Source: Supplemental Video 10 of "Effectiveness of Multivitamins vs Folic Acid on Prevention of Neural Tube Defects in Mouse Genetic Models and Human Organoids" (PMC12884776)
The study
The authors grow neural tube-like organoids (neuroectoderm with a lumen, embedded in Matrigel) from human iPS cells, and compare how folic acid alone, inositol alone or a folic acid-containing multivitamin/mineral mix (MVM) affects cell behaviour, in wildtype and in mutant organoids.

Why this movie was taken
It is one of a set of live recordings, one per genotype and medium, used to count and time mitoses. This organoid carries a CRISPR deletion of the HAT (histone acetyltransferase) domain of GCN5 and is grown in MVM medium (label in frame: "GCN5 KO_MVM"). Green is H2B-EGFP, a histone tag that marks chromatin in nuclei and chromosomes. Single panel, spinning disc confocal, imaged between days 5 and 6 of induction; about 5 slices 2.5 µm apart were taken per time point, but whether this is one slice or a projection is not stated. One frame every 3 min for 3 h; the printed clock is h:min:s. Scale bar 15 µm.

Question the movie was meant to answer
How many cells divide in this mutant organoid in MVM medium during the recording, where do they divide, and how long does each mitotic stage last?

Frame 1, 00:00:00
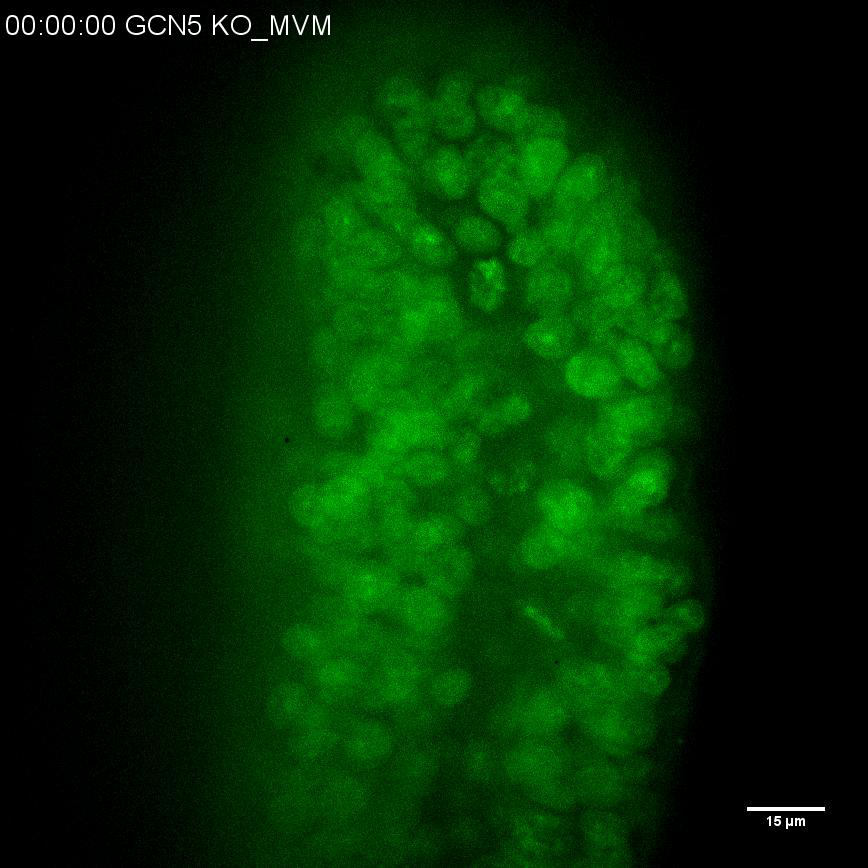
This neural tube-like organoid is a pseudostratified neuroepithelium: each progenitor normally spans the wall from the outer, Matrigel-facing basal side to the apical surface at the lumen. In such epithelia, nuclei shuttle with the cell cycle, replicating DNA away from the lumen and moving to the apical surface to divide, which keeps the wall intact while it grows. H2B-EGFP reports chromatin, so compaction, alignment and separation of chromosomes can be timed. GCN5 acetylates histones, and loss of its HAT activity causes neural tube defects in mice; the recording asks how these mutant progenitors divide when given MVM, though any effect requires the companion movies.

At the start most progenitors are in interphase, with smooth oval nuclei stacked several deep around a central nucleus-poor strip, probably the lumen and adjoining apical cytoplasm. A few cells near that strip have condensed chromatin. One, toward the rounded end, has coarse chromosomes in a ring-like arrangement within a dark, nucleus-free zone, suggesting late prophase or prometaphase. Another, farther down, has aligned its chromosomes into a thin plate about 10 µm long, a metaphase seen edge-on. Faint chromatin clumps between them could be a prometaphase partly out of focus or a dying cell; later frames should discriminate.

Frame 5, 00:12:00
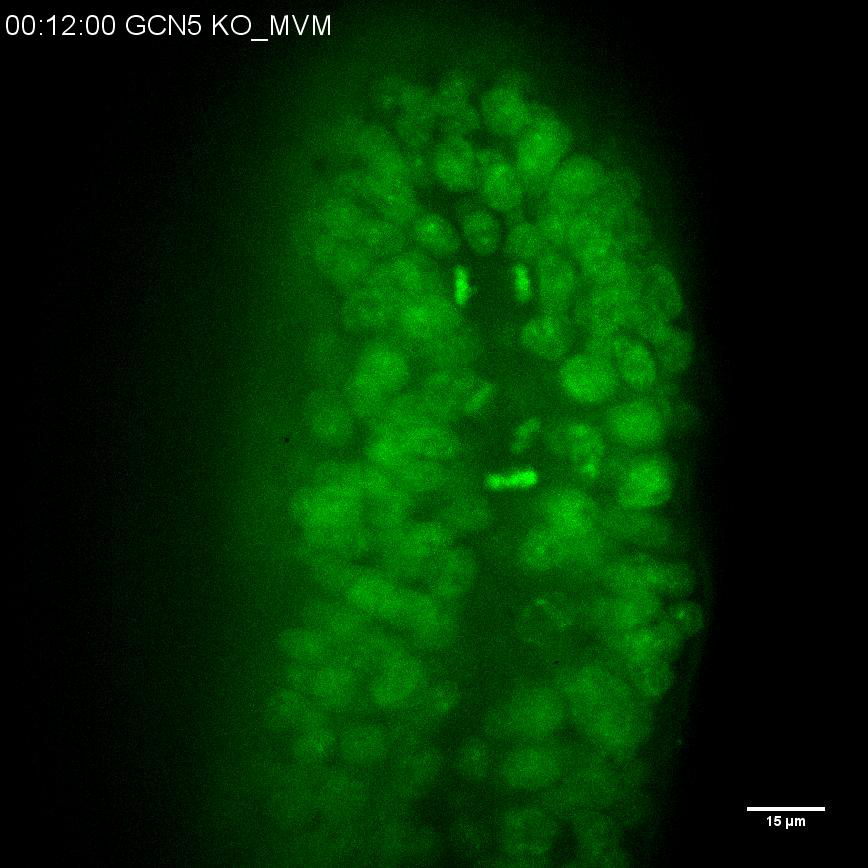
The progenitor beneath the rounded end has gone from prometaphase into anaphase. Its chromosomes were still unaligned at 3 min, formed a tight plate at 6 min and had split by 9 min, so full alignment lasted under 6 min. Such a switch normally means the spindle checkpoint was satisfied and cohesin cleaved. The sister sets have moved from about 7 to 12 µm apart in 3 min, probably with spindle elongation contributing. A small tuft trails from one set, but no bridge joins them. They separate side by side at the lumen's tip, a division in the plane of the epithelium.

The faint clumps midway down resolve into a prometaphase ring, then a metaphase plate across the strip by 12 min. Just above, two parallel bars about 12 µm apart are probably sister sets of another division, because an oblong chromatin mass lay between them at 0 min. The lower metaphase turns from edge-on to oblique at 6-9 min and opens into a large faint ring by 12 min, either a tilted plate or sisters starting to part. In the middle of the facing wall, another cell condenses into clumps at 3-6 min and a rough band by 9 min. Farther down, near the limit of view, a plate shows only at 9 min.

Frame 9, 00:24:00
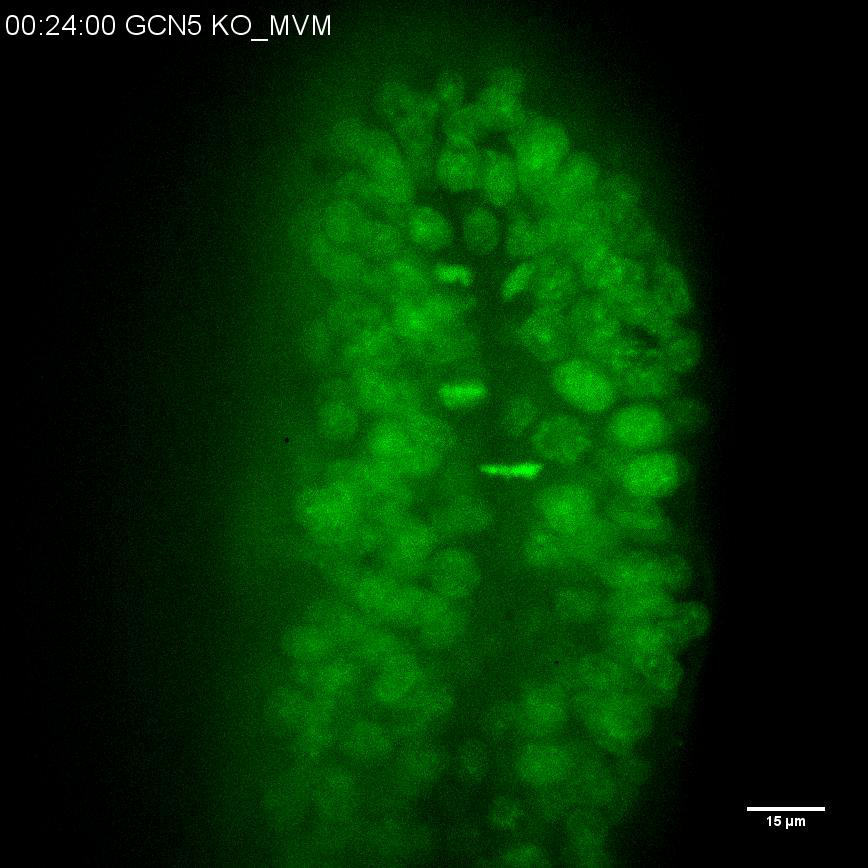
The progenitor midway along the lumen stays in metaphase while its spindle turns. Its plate tilts by roughly 25° at 15-18 min, swings back by 21 min and is still unsplit at 24 min, at least 12 min against under 6 min in the first division. Cortical dynein pulling on astral microtubules probably causes the rocking. The longer hold could reflect an unsatisfied checkpoint or ordinary variation; one cell cannot link it to GCN5.

The lower progenitor has divided. A sharp bar and a fainter companion, probably partly out of focus, lie about 10 µm apart at 15-18 min, curve by 21 min and leave a dim, rounded nucleus by 24 min, which fits anaphase then telophase. The first division's sister chromatin stopped separating at about 12 µm, then pivoted, still compact. The two fainter bars close to about 8-9 µm and dim, one becoming a small rounded body, also as in telophase.

The mid-wall cell's condensed chromatin opens into a ring, then a rosette about 9 µm wide by 24 min, and has shifted toward the lumen, so it may be finishing its apical approach during mitosis. On the opposite side, coarse chromatin gathers into a thick bar by 24 min: a plate or telophase chromatin. Near the limit of view, a small ring and a partner about 9 µm away suggest another division.

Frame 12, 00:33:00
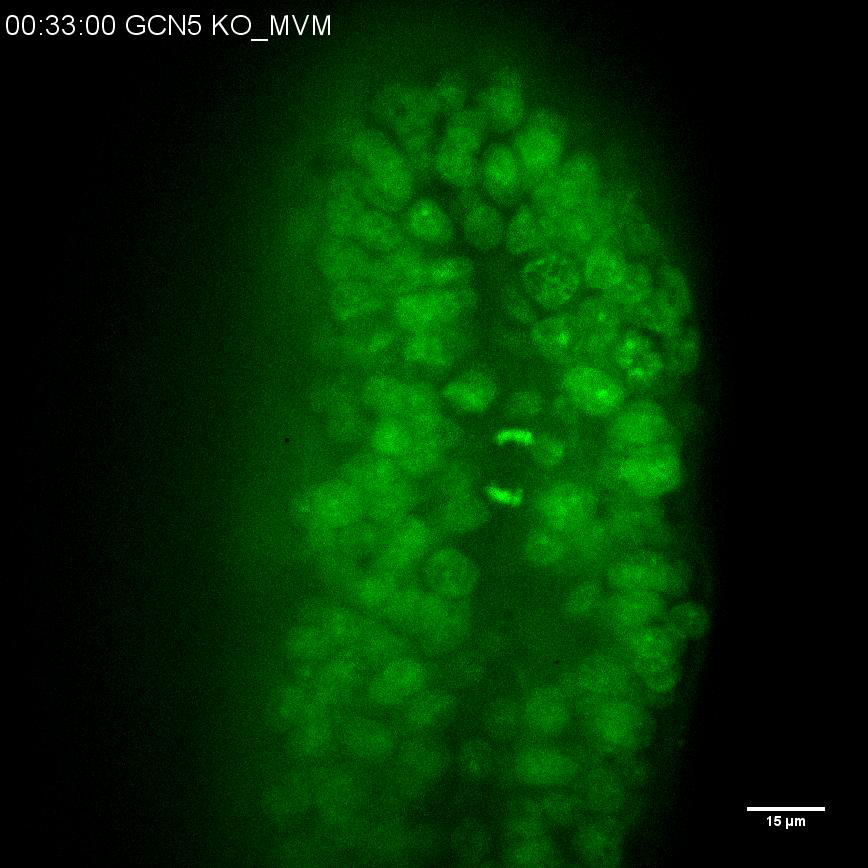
The progenitor midway along the lumen has finally entered anaphase, after at least 15 min in metaphase. Its plate is intact at 27 min, opens into a ring-like outline by 30 min, probably separating sisters with trailing arms seen slightly tilted, and becomes two compact sets about 12 µm apart by 33 min. This clean split with no visible bridge makes a permanent checkpoint block unlikely. The sisters separate along the lumen, within the plane of the epithelium.

The mid-wall cell that drifted to the lumen probably divides too: its rosette is intact at 27 min, and a smaller bright clump with a dimmer partner about 8 µm away replaces it at 30 min, dimming by 33 min. The partner is faint, so this stays tentative. The first division's daughters lose their sharp chromatin, consistent with late telophase. The thick bar beside the lumen swells into a smooth, oval nucleus without a visible split. This favours telophase chromatin over a plate, although no sister was seen, so its history is unresolved.

A rounded nucleus next to the lumen now resolves coarse threads, indicating prophase at the expected apical site. Near the basal edge, about 20 µm from the lumen, another nucleus condenses into clumps and a ring by 33 min: an unusually placed early mitosis or a dying cell.

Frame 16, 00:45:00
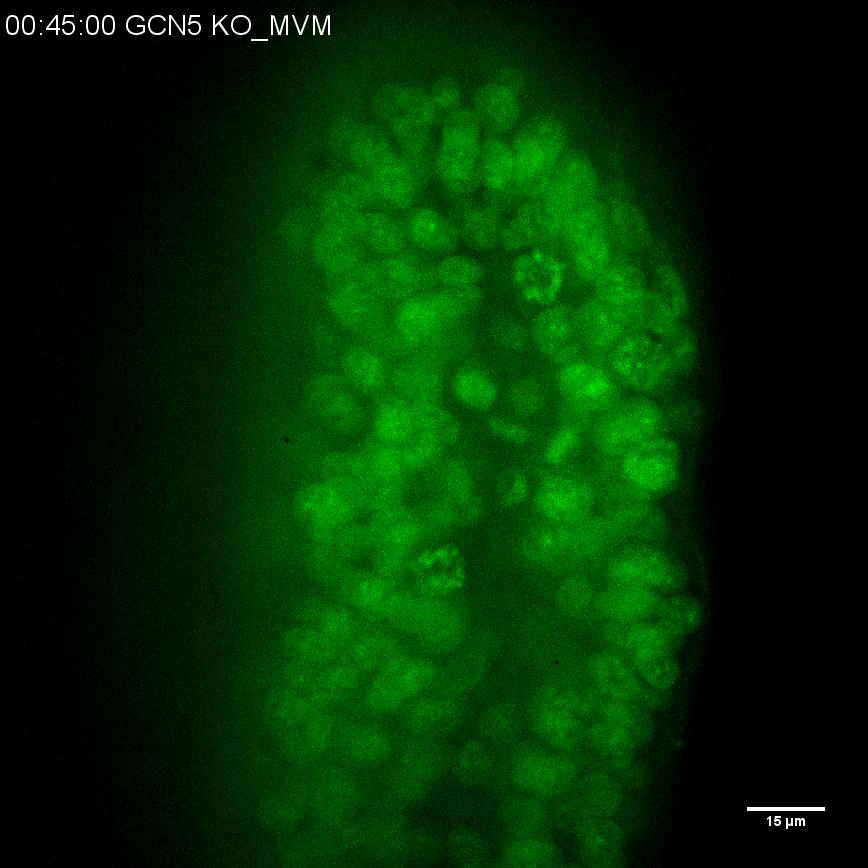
The midway progenitor is finishing mitosis as two more enter it. Its sister chromatin peaks at about 12 µm apart at 36 min, then pivots and draws back to about 8 µm by 42 min, so anaphase spread is brief. By 45 min both sets are dim, consistent with telophase decondensation, though focal drift may contribute; cytokinesis remains unlabelled.

The prophase cell nearer the rounded end breaks up its smooth nuclear outline by 36 min, suggesting nuclear envelope breakdown. Its chromosomes gather into a ragged oblique plate by 42 min but form an open ring at 45 min, probably because the spindle turned toward the viewer. Stray arms make this late prometaphase rather than secure metaphase.

Across the lumen and farther down, a rounded apical nucleus condenses coarse threads by 42 min and irregular clumps by 45 min, suggesting prometaphase. The basal cell keeps coarse chromatin without fragmenting or aligning, which weakens the dying-cell reading but leaves a slow prophase unproven.

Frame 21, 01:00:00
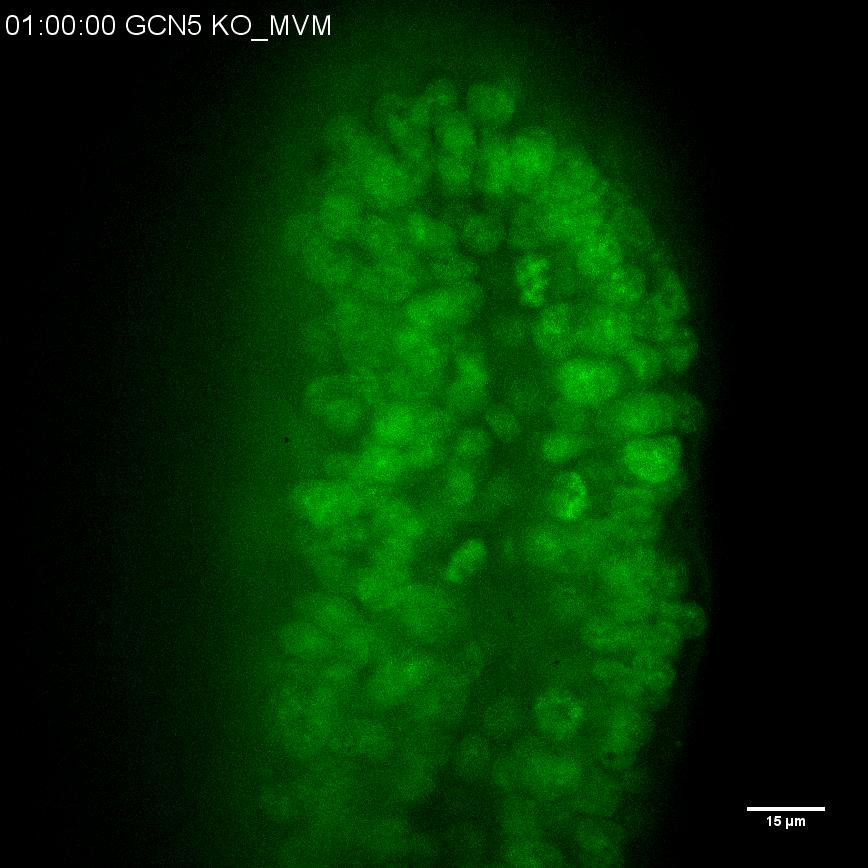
Four progenitors are now in mitosis along the lumen, two of them new entrants, but none visibly separates its sisters in this interval. The cell across the lumen, in prometaphase at 45 min, arranges its chromosomes in an open ring by 48 min, probably around the forming spindle, and has a compact oblique plate by 57-60 min. Congression therefore took roughly 12-15 min, though it partly left focus at 54 min.

The cell nearer the rounded end lags. Its chromatin alternates between open and narrow outlines, supporting a turning spindle, and remains a ragged band at 60 min, about 24 min after probable envelope breakdown. Incomplete attachment could hold the checkpoint on, but tilt may hide alignment.

Of the newcomers, one smooth apical nucleus turns granular at 51 min and clumped by 54 min, a rapid entry; another, farther down, holds a prometaphase-like ring about 10 µm wide. One midway daughter rounds into a small, dim nucleus, consistent with mitotic exit. In the outer wall, the basal cell's threads form a ring at 48 min, then contract to a compact, lumpy mass about 7 µm wide by 51-57 min. Contraction without fragmentation fits chromosomes gathering for a non-apical mitosis better than death, but no clear plate appears.

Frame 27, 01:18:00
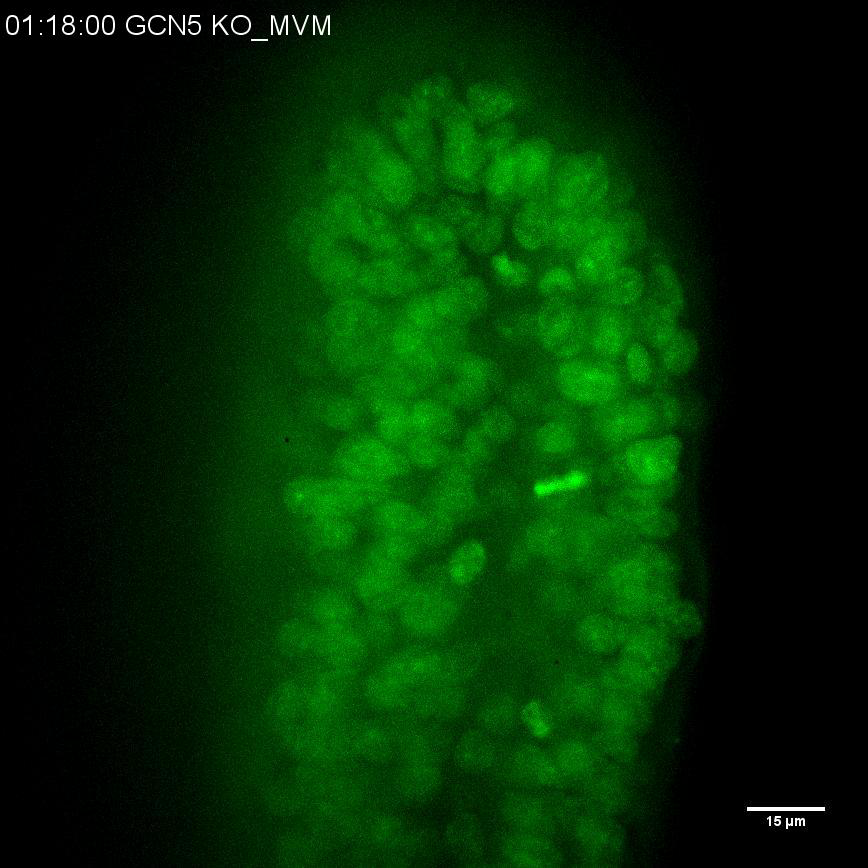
The lagging progenitor nearer the rounded end apparently satisfies its checkpoint and divides. Its chromosomes form an open ring at 63 min, a smaller ragged cluster with a blurred partner by 66 min, and two sets about 10 µm apart at 72 min, so anaphase began roughly 30 min after envelope breakdown. One set is now crescent-shaped, as in late anaphase or telophase. The partner's early blur suggests the spindle was tilted out of focus, which would explain the earlier open outlines.

The rapid entrant beside the lumen congresses within about 9 min of condensing. Its plate swings from oblique to nearly perpendicular to the lumen between 63 and 66 min, then holds there, unsplit, for at least 12 min, set for planar division. The cell across the lumen alternates between bar and open oval without visible sister separation, probably a rocking spindle. The lowest newcomer keeps an open rosette until 75 min, then shows a compact mass with about half its earlier H2B signal at 78 min, as expected if anaphase left one sister set in view.

In the outer wall, the basal cell's chromatin becomes a curved bar by 63-69 min and a small, smooth oval by 78 min, resembling one sister set leaving mitosis. A short bar inside the lumen strip at 63-69 min is unexplained, perhaps a sister set from a division out of focus.

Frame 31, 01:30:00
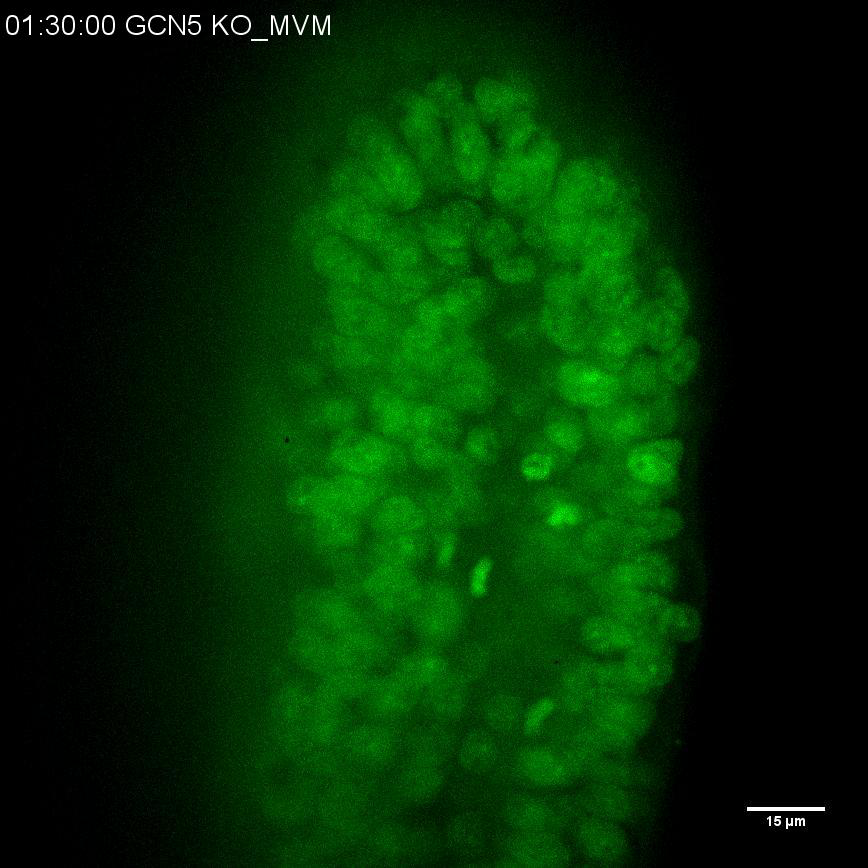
Two progenitors pass the metaphase-to-anaphase transition almost together, probably as each satisfies its own checkpoint. The rapid entrant beside the lumen still has an intact plate at 81 min, then two ragged sister sets about 8 µm apart by 84 min and 11 µm by 87 min, with no visible bridge. Its metaphase lasted roughly 18 min. The sisters part along the lumen, a planar division as its earlier spindle swing predicted. By 90 min one set shows as a small ring, probably a tilted daughter disc nearing telophase.

The progenitor across the lumen splits by 81 min, some 20 min after its plate formed, into parallel bars about 8, then 9-10 µm apart. Here one sister lies toward the lumen and a fainter one deeper in the wall, so this division looks oblique or apicobasal, though spindle tilt limits that reading.

Near the rounded end, a daughter's crescent widens into a smooth oval nucleus by 90 min, supporting mitotic exit. The lowest newcomer's compact mass stays small, 6-7 µm across and well below its former rosette in H2B signal, then turns edge-on as a short bar by 87-90 min. This supports a single sister set whose partner lies out of focus, so it probably divided across the imaging plane.

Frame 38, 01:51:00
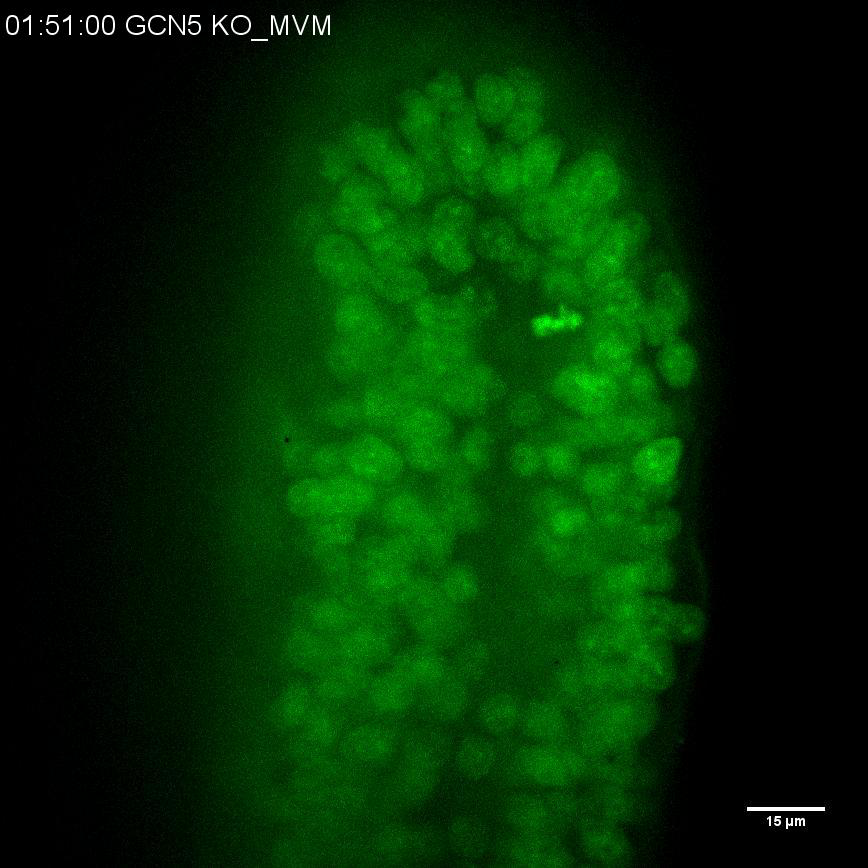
The epithelium clears its mitotic wave as a new progenitor enters. The rapid entrant's daughters finish mitosis: their sister sets are compact at 93 min, swell and blur by 96 min, and are dim, rounded nuclei from about 102 min. Chromatin thus decondensed within about 20 min of anaphase onset, presumably as Cdk1 activity fell and envelopes reformed. Across the lumen, the inner sister similarly thickens and rounds into a small nucleus at the wall's apical edge. Its deeper partner is lost among neighbours, so the oblique division remains tentative. The lowest newcomer's short bar thickens and dims from 93 to 96 min before blending with its neighbours, as a decondensing daughter would; its sister was never in view.

Nearer the rounded end, an apical progenitor shows coarse threads by 102 min, an open ring of clumped chromosomes at 105-108 min, and a plate about 9 µm long at 111 min. This fast congression, roughly 9 min, contrasts with the earlier laggard. One arm still protrudes, suggesting incomplete alignment. The plate lies across the lumen's long axis, so its spindle is set for planar division.

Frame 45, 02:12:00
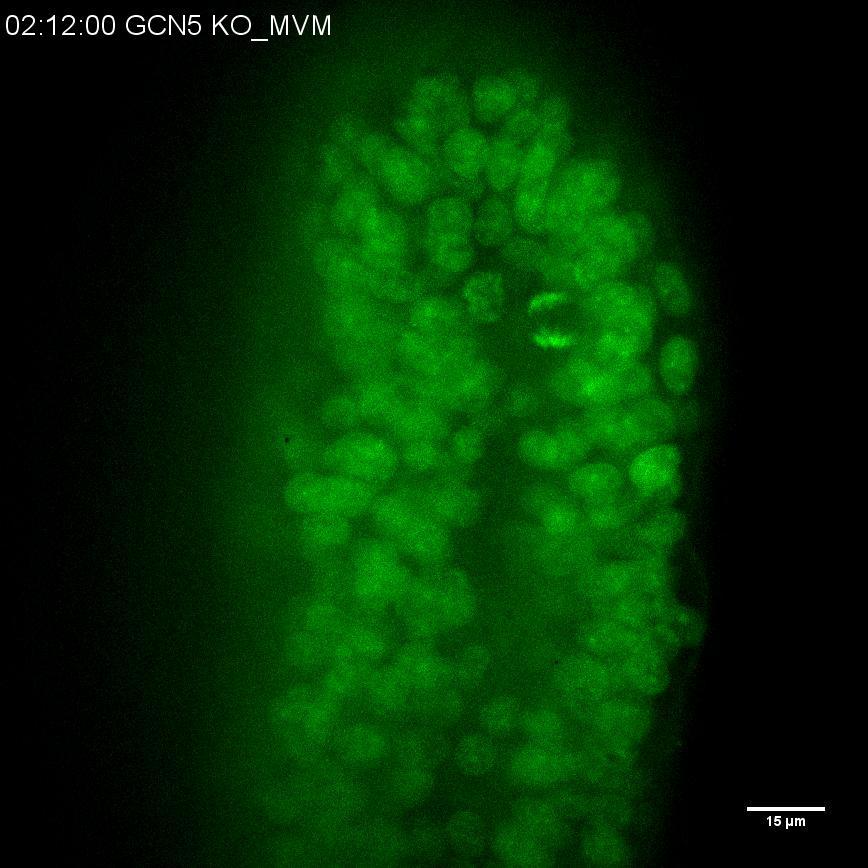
The fast-congressing apical progenitor near the rounded end completes alignment and enters anaphase. Its protruding arm has largely joined the plate by 114 min, so the last chromosome probably gained stable spindle attachment then. The plate stays intact through 129 min, with slightly ragged edges and only small tilts. By 132 min its sisters lie about 8 µm apart, with arms trailing toward the midzone and no obvious bridge. Metaphase therefore lasted about 15-18 min, so quick congression did not bring an equally quick anaphase. The steady spindle kept its earlier orientation, and the sisters separate along the lumen, a planar division as predicted.

Across the lumen, faint coarse threads visible from about 114 min sharpen into clumps by 123 min, a narrow oblique band at 126 min and a lobed ring at 129-132 min. A band that opens into a ring within 3 min suggests gathered chromosomes turning to face the viewer, so this is prometaphase or a tilted metaphase at the apical surface rather than prophase or death. Focus drift may explain part of its emergence.

